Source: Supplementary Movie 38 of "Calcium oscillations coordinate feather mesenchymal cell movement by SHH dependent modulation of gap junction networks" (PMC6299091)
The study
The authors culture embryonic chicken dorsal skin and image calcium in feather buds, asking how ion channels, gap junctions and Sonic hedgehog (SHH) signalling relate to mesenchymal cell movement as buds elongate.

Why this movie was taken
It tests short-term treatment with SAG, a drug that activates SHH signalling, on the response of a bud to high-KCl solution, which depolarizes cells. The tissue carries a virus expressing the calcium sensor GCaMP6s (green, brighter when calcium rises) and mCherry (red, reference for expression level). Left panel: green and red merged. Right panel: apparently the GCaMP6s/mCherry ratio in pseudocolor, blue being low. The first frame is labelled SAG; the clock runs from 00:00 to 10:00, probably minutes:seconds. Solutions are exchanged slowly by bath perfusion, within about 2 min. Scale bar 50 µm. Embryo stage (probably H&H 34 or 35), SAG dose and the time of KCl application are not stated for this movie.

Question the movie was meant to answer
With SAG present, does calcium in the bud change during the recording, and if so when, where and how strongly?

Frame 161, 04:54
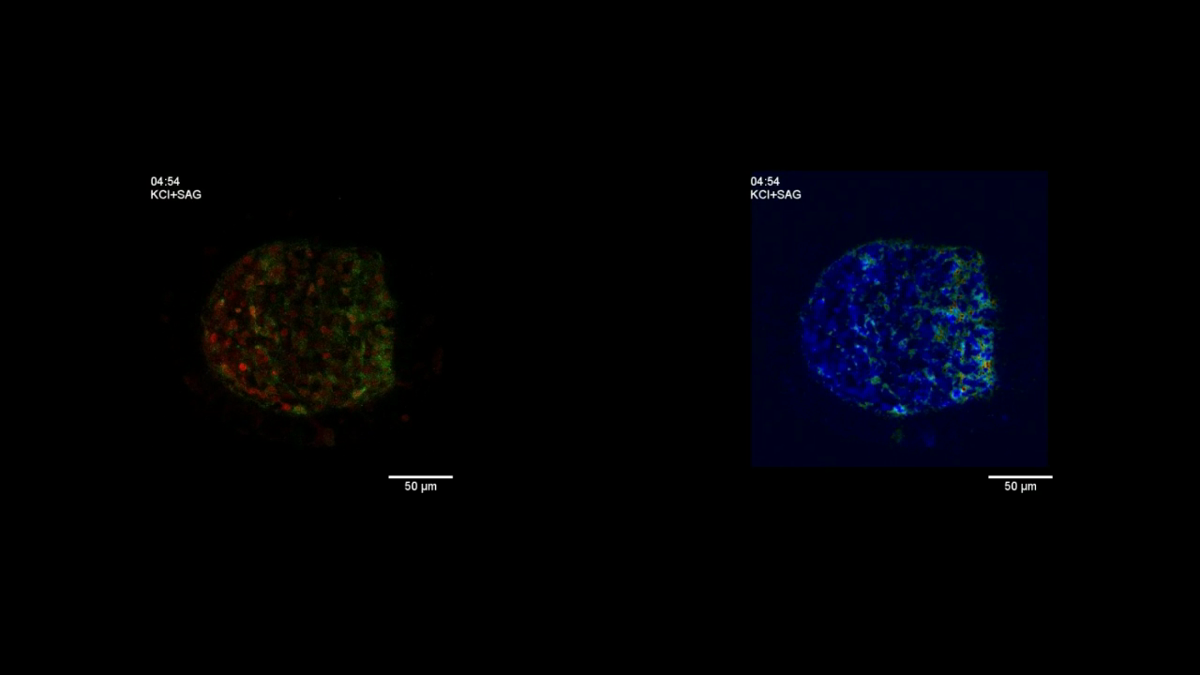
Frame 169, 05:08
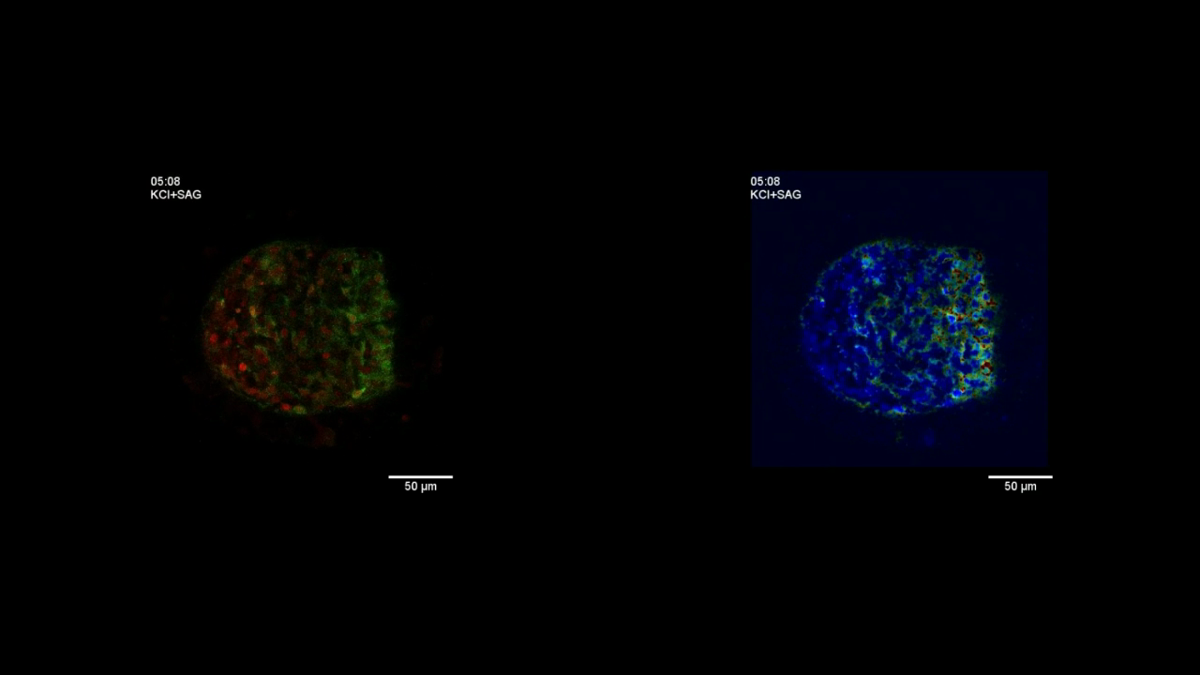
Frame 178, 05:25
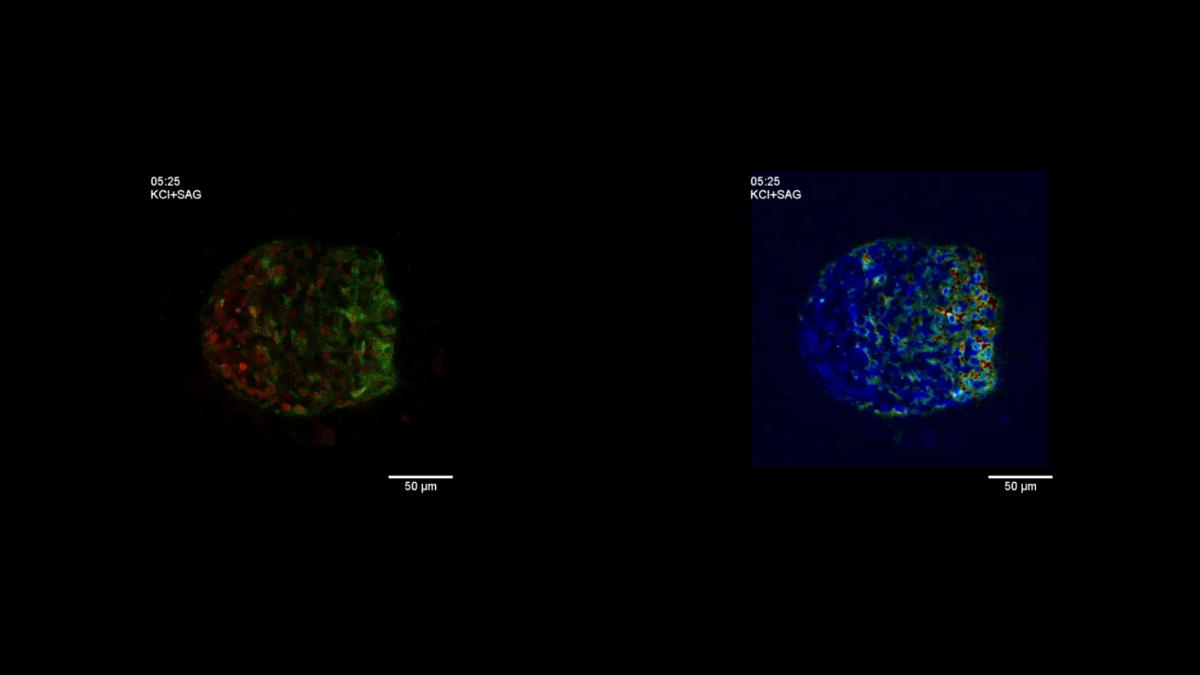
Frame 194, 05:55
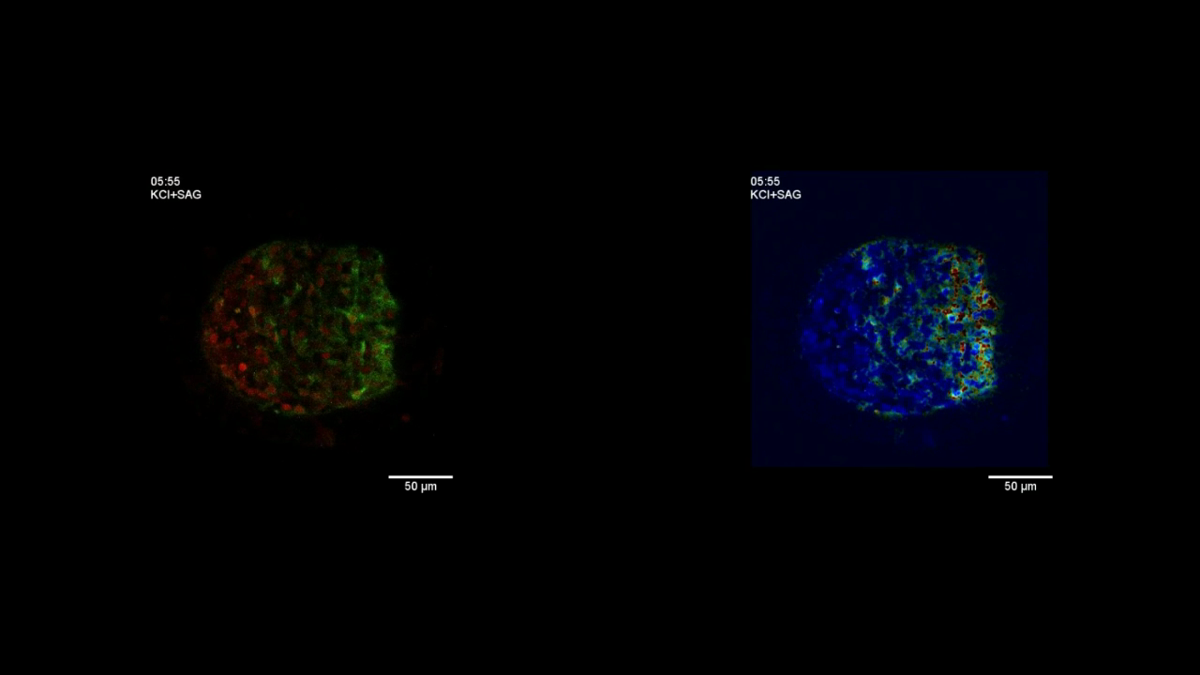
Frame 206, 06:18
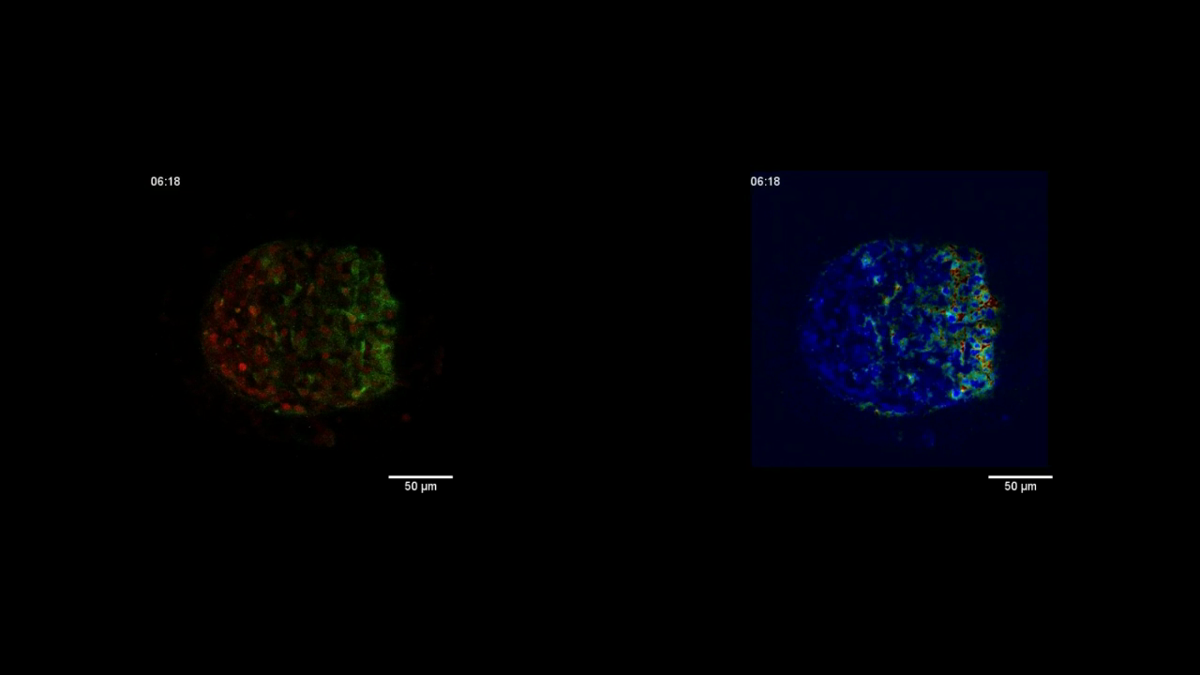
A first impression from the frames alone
Weakest responders end their calcium response while KCl is still labelled. Frames: rounded-edge cells level off by about 05:00 and lose about half of their rise by 05:55, before the label disappears near 06:04. Straight-side cells hold a plateau over the same period and mCherry stays steady. Inference: low amplitude and early self-termination go together, which fits faster-inactivating channels or stronger pumping on the rounded side. The same depolarizing signal would then be brief at one end of the bud and sustained at the other, which could matter for calcium-dependent cell movement.

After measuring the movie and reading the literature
Front of feather bud stops responding sooner
In one drug-treated feather bud, and in one untreated bud out of five other movies, calcium at the front end peaks early and falls by half or more while the depolarizing salt is still labelled as present, whereas the back end stays high; the cause is untested.

What cannot be told comes first. Nobody measured voltage or potassium in the tissue, and no blocker was applied by region, so the cause is untested. The supplementary figure for this movie could not be displayed.

The first reader saw correctly. Cells on the rounded side of this bud raise calcium a little, peak at about 05:00 and lose half of that rise by 05:55; the KCl label goes off at about 06:04. The straight side, with a rise six times larger, keeps 96%. The change is a gradient across the bud, and rim and interior on the same side agree. Drift and mCherry changes are too small to explain it.

The rounded side also starts first, by about 14 s, which suggests earlier arrival of KCl or a lower threshold. A simple shift would not halve the width (38 against 74 frames).

Of five other movies, one shows the same contrast: an untreated H&H 35 strip, with 42% remaining at the front and 79% at the back when KCl is switched off. Only this movie and the main one properly test decline during labelled KCl; in the three other explants the response peaks after label-off. In those, the H&H 35 explant shows no regional difference, the Cyclopamine bud shows earlier but not shorter responses on its weak side, and the H&H 34 explant is ambiguous. The H&H 34 strip is not testable.

Weak response and early ending are not firmly bound together. In the H&H 35 strip, patches of equal amplitude still differ, 52% against 73%, but in the main movie matching leaves only 76% against 85%. Aligned on their own peaks, patches differ clearly in the main movie (0.59 against 0.82 after 20 frames) but little in the strip (0.74 against 0.82), so most of the strip contrast is an earlier peak. The front falls while the back still rises in both, which one sensor curve cannot give; but the Cyclopamine bud does this too by timing alone, so uneven delivery remains open.

The paper reports heterogeneous and biphasic responses, in strips too, and credits depolarization closing CRAC channels. Raised resting calcium, expected from that, is absent in front patches. Its Fig. 2 averages the whole mesenchyme, and some traces turn down before the KCl bar ends. Six searches, with two papers opened besides the source, found no regional comparison of duration. What is new is small: a front-to-back difference in timing and duration in two buds. The deciding test is long KCl under fast exchange, with voltage imaging and a dye marking arrival.

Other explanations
1. Uneven KCl delivery and washout as the main cause, about 35%. For: the anterior rises first in the main movie; Movie 37 shows nearly a pure shift (half-rise 182 against 194, half-fall 247 against 258, width 64 against 66); exchange takes up to 2 min. Against: width is reduced, not only shifted, and is below the labelled exposures of 99 and 117 frames. The label marks the solution, not tissue potassium, so this stays open.
2. Sensor non-linearity or saturation, about 10% as main cause. For: amplitude tracks fraction remaining in the main movie (rho 0.57; 0.31 given position and mCherry, position 0.23 given amplitude and mCherry), and matching shrinks the difference there. Against: front falling while back rises (main -22% and +28%; Movie 3 -20% and +16%), which one fixed monotonic curve cannot give. The same opposite slopes occur in Movie 37 (-8% and +14%), where timing shift suffices, so this test does not exclude delivery.
3. Depolarization closing CRAC channels, the authors' account of biphasic cells, about 5-10%. Against: anterior patch resting green/red is lower, not higher (main 0.21 against 0.28; Movie 3 0.47 against 0.63), with only a late -5 to -6% end level. Single cells were not tested.
4. Excess sensor buffering in mCherry-rich anterior cells (authors): expected to slow decay (established principle); mCherry against remaining rho -0.13.
5. Focus, drift, bleaching: rejected.

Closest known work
Nearest, opened: PMC6299091 (source). Same tissue, stimulus and recordings; reports posterior-biased, non-isotropic and biphasic responses. Left as new: only the front-to-back difference in timing and duration, in 2 movies. PMC8214094 (opened, same laboratory): nifedipine randomizes feather orientation; passages read give no KCl kinetics by region. PMC7711227 (opened, review): high KCl raises neuronal calcium for as long as it is applied, and strong depolarization inactivates some channels; no buds. PMC4890872 (abstract only): Cav1.2 inactivation as spontaneous ending of calcium current. PMC3499395 (abstract only): transient and sustained calcium influx in depolarized mouse aorta.

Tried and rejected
Drift, focus and bleaching as cause. Rim effect: in the main movie left rim and left interior agree (0.47 and 0.54 remaining), as do right rim and right interior (0.88 and 0.90). SAG as necessary cause: Movie 3 shows it without SAG; whether SAG alters it cannot be told from one movie. The rule that weak response and early ending go together: fails in Movie 37, and in Movie 3 anterior and middle fifths have similar rises (24.7 and 21.1) but 0.42 and 0.64 remaining. Dropped from the first draft: a general claim of independence from amplitude. Patches within a bud are not independent animals, so intervals describe one movie each.

